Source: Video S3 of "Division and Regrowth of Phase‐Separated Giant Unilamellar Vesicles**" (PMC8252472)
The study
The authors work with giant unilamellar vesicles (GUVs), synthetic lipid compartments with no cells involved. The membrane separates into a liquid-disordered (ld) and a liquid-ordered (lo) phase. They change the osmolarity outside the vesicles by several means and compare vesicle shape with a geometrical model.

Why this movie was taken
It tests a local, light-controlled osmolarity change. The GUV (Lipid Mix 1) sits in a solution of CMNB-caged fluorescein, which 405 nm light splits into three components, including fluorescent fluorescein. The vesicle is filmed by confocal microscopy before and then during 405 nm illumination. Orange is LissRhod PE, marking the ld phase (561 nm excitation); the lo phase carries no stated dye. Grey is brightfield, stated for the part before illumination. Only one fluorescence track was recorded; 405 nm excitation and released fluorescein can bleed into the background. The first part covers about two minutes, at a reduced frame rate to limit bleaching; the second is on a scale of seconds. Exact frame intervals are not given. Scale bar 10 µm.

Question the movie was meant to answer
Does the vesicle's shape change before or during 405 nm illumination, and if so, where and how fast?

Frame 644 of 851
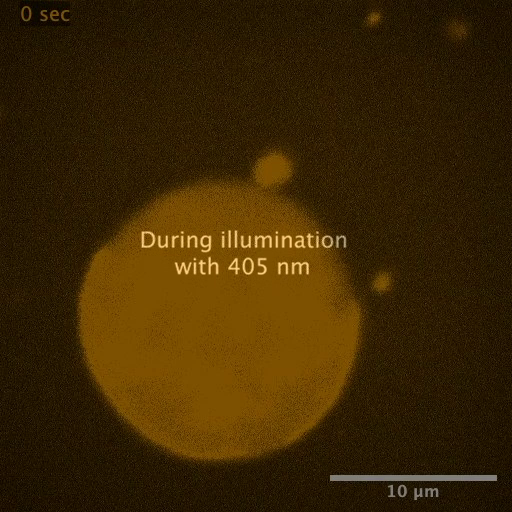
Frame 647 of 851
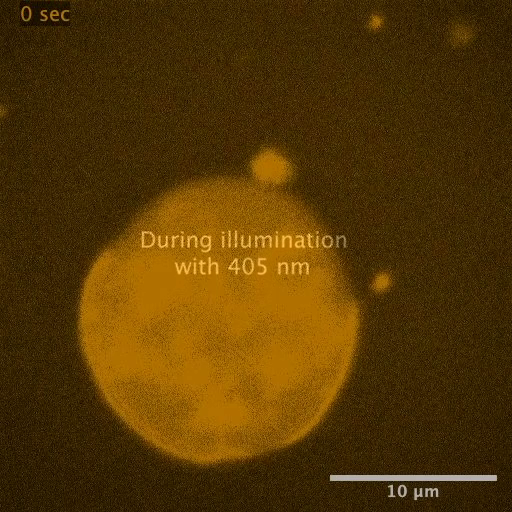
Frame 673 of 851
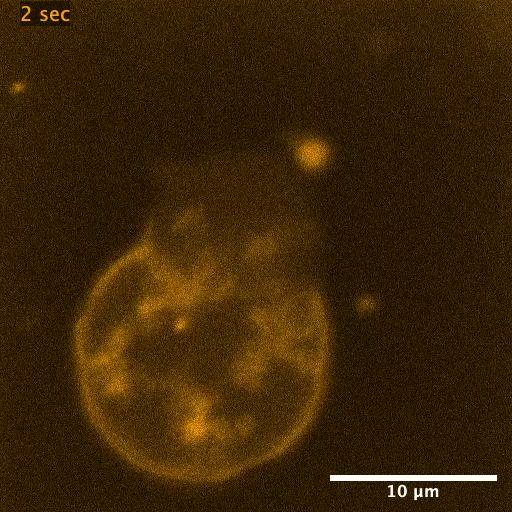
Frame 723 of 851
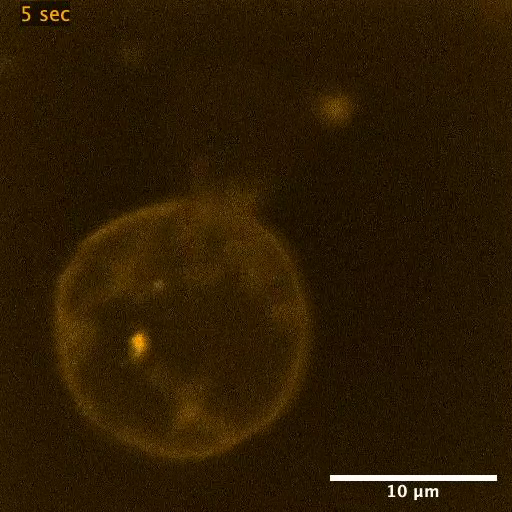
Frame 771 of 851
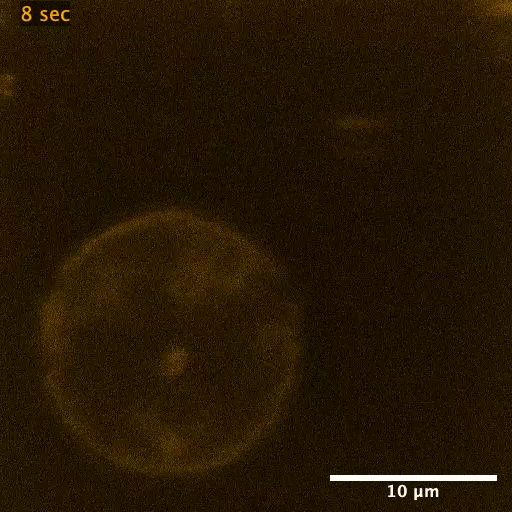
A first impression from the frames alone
Closure may be too fast for a modest osmotic water loss. Seen: the ring goes from about 15.5 µm to apparent closure in about 6 s on the movie clock. Calculated: at fixed membrane area, closing this vesicle (about 17 µm wide, roughly 2500 µm³, 890 µm²) needs about a quarter of the volume to leave, or about 100 µm³/s. That is an average water velocity through the membrane near 0.1 µm/s. Established: lipid bilayers have osmotic water permeability of roughly tens of µm/s, lower when rich in cholesterol, so this flux needs a standing gradient of order 0.1 M or more. Inference: uncaging must add a very large amount of solute close to the membrane, while small products diffuse away within seconds. Otherwise something besides water loss, such as membrane area gain, shares the driving. The background does not give the caged-dye concentration, so this is a constraint, not a contradiction.

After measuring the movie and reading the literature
Light-driven vesicle division outpaces osmotic water loss
A lipid vesicle closes off into two within about 7 seconds of violet light, but the dye concentration given in the paper could draw out only about 1% of its water by osmosis in that time, so the usual water-loss explanation seems too slow, and what else supplies the slack membrane has not been tested.

First, what is missing: no movie repeats the experiment, the permeability of this membrane was not measured, and the replacement mechanism is untested and failed to repeat in 2 of 2 further vesicles.

A phase-separated vesicle can only be squeezed at its ld-lo boundary if it has slack membrane: water must leave or membrane must be added. The paper says water leaves because uncaging raises the outside osmolarity. The first reader asked whether six seconds is enough.

The observation holds. The ld opening closes in about 6 s, matching the paper's plot, with consistent scale. At fixed area about a quarter of the volume must go.

The missing number is in the supplement: 1.73 mM caged dye against 13 mM sucrose. Splitting every molecule into three adds at most 3.46 mOsm, about thirty times below the reader's 0.1 M. Published permeabilities run from 2 µm/s in sphingomyelin-cholesterol to 72 µm/s in POPC. At 10-50 µm/s, six seconds removes under 1% of the volume, at 150 µm/s 2%; a quarter needs about 1700. Two other vesicles in Fig S11 would need about 460 and 680. So the shortfall is 3 of 3 measured. The paper treats efflux as instantaneous, and its maximum osmolarity ratio, 1.27, lies below the required 1.37.

What supplies the slack is less clear. Here the parent has R 7.9-8.13 µm and the daughters 7.56 (or 7.78) and 4.58 µm: visible area up 18-31%, volume -2 to +15%. The same fits on one evaporating vesicle recover constant area and an 8-11% volume loss. The vesicle is full of ld membrane, whose signal relative to the outline halves during closure. I infer, for this one vesicle, that membrane entered the outline.

Several results go against that. S11a and S11b show apparent volume loss of 31-39% and no area gain. A section 3.5-3.9 µm off the equator would fake the gain; the last frames before light are below the largest radius seen, 8.17 µm, though no frame reaches the 8.84 needed, and ring sharpness does not settle it. In Fig S12 a DOPC vesicle stays round and dye-tight after 1 s of uncaging, which speaks against fast growth or leaks there. Light without dye did nothing in the control shown.

Light-driven area gain is known: F-azo adds about 5% and buds vesicles in 4-15 s; chlorin e6 with 405 nm light divides deflated vesicles in seconds. What is left as new is the kinetic objection to the osmotic account, firm but arithmetic, and one vesicle with an apparent area gain.

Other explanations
A. Section off the equator before light, making the parent look small (about 25%). Needs true R 8.84 µm and an offset of 3.5-3.9 µm. For: focus shifts; R ranges 7.3-8.17 in part 1, and the last frames (7.84) sit below the maximum, so they are somewhat off-equator. Against: no frame reaches 8.84; the ring is a little thinner where R is larger (r = -0.45, weak). If true, volume fell about 24% at constant area, and osmosis is still too slow.
B. Real volume loss by a non-osmotic route such as photo-induced leaks or pores (about 20%). For: S11a,b look as if they lost 31-39%. Against: S12 shows fluorescein still outside after 1 s of light (different lipid, short); no volume fall in this movie.
C. Osmosis as the authors state (about 5%). For: caged dye needed; slow osmotic versions work. Against: over thirtyfold flux shortfall at 50 µm/s; the paper's maximum ratio 1.27 is below its required 1.37, for which it invokes local inhomogeneities.
D. Pre-existing excess membrane released by lost tension or curvature change: a form of explanation 2, not separable here.
E. Clock or scale artefact (under 5%): Fig 4e and checked scale bars agree.

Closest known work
PMC6096984 (passages opened), nearest in mechanism: UV on water-soluble F-azo buds GUVs in 4-15 s with about 4-5% membrane area increase. Same: seconds-scale, light-driven area gain. Differs: photoswitch, smaller gain, no ld-lo division.
PMC8323123 (passages opened; same group): chlorin e6 with 405 nm light divides already deflated GUVs in seconds by lipid peroxidation. Differs: deliberate photosensitizer, pre-deflation, no caged dye.
PMC8252472 (source; passages and supplement opened): same movie, read as osmotic at constant area.
PMC9224789 (review, passages opened): repeats the osmotic account (placing the dye inside), no kinetic objection there.
PMC10552762 (passages opened): cites the water permeabilities used here; unrelated system.
PMC13674224 (passages opened): fixes water permeability at 1 µm/s as an operational value; not used.
PMC6081385 (abstract only): charged electroformed GUVs carry inward nanotubes on deflation.
Left as new: the kinetic objection to caged-dye osmotic division, and one vesicle with apparent area gain.

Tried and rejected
Volume of revolution after about frame 667: contour picks up an attached bright particle, A inflated. Outer-edge circle fits after division: large residuals, replaced by ring-peak fits. Separate ld and lo cap growth: depends on tilt. Ring sharpness as a focus test: outer half-width 0.42-0.56 µm, only weakly linked to R (r = -0.45), so it cannot exclude rival A. Interior-to-ring fall: suggestive only. S2 enzyme movie not measured: already budded at first views. S11 values are hand readings of author-drawn circles; S11c not measured. Area gain as a general rule for light-triggered division: rejected, 0 of 2 in S11. Searches for a printed challenge to the uncaging mechanism: none found.

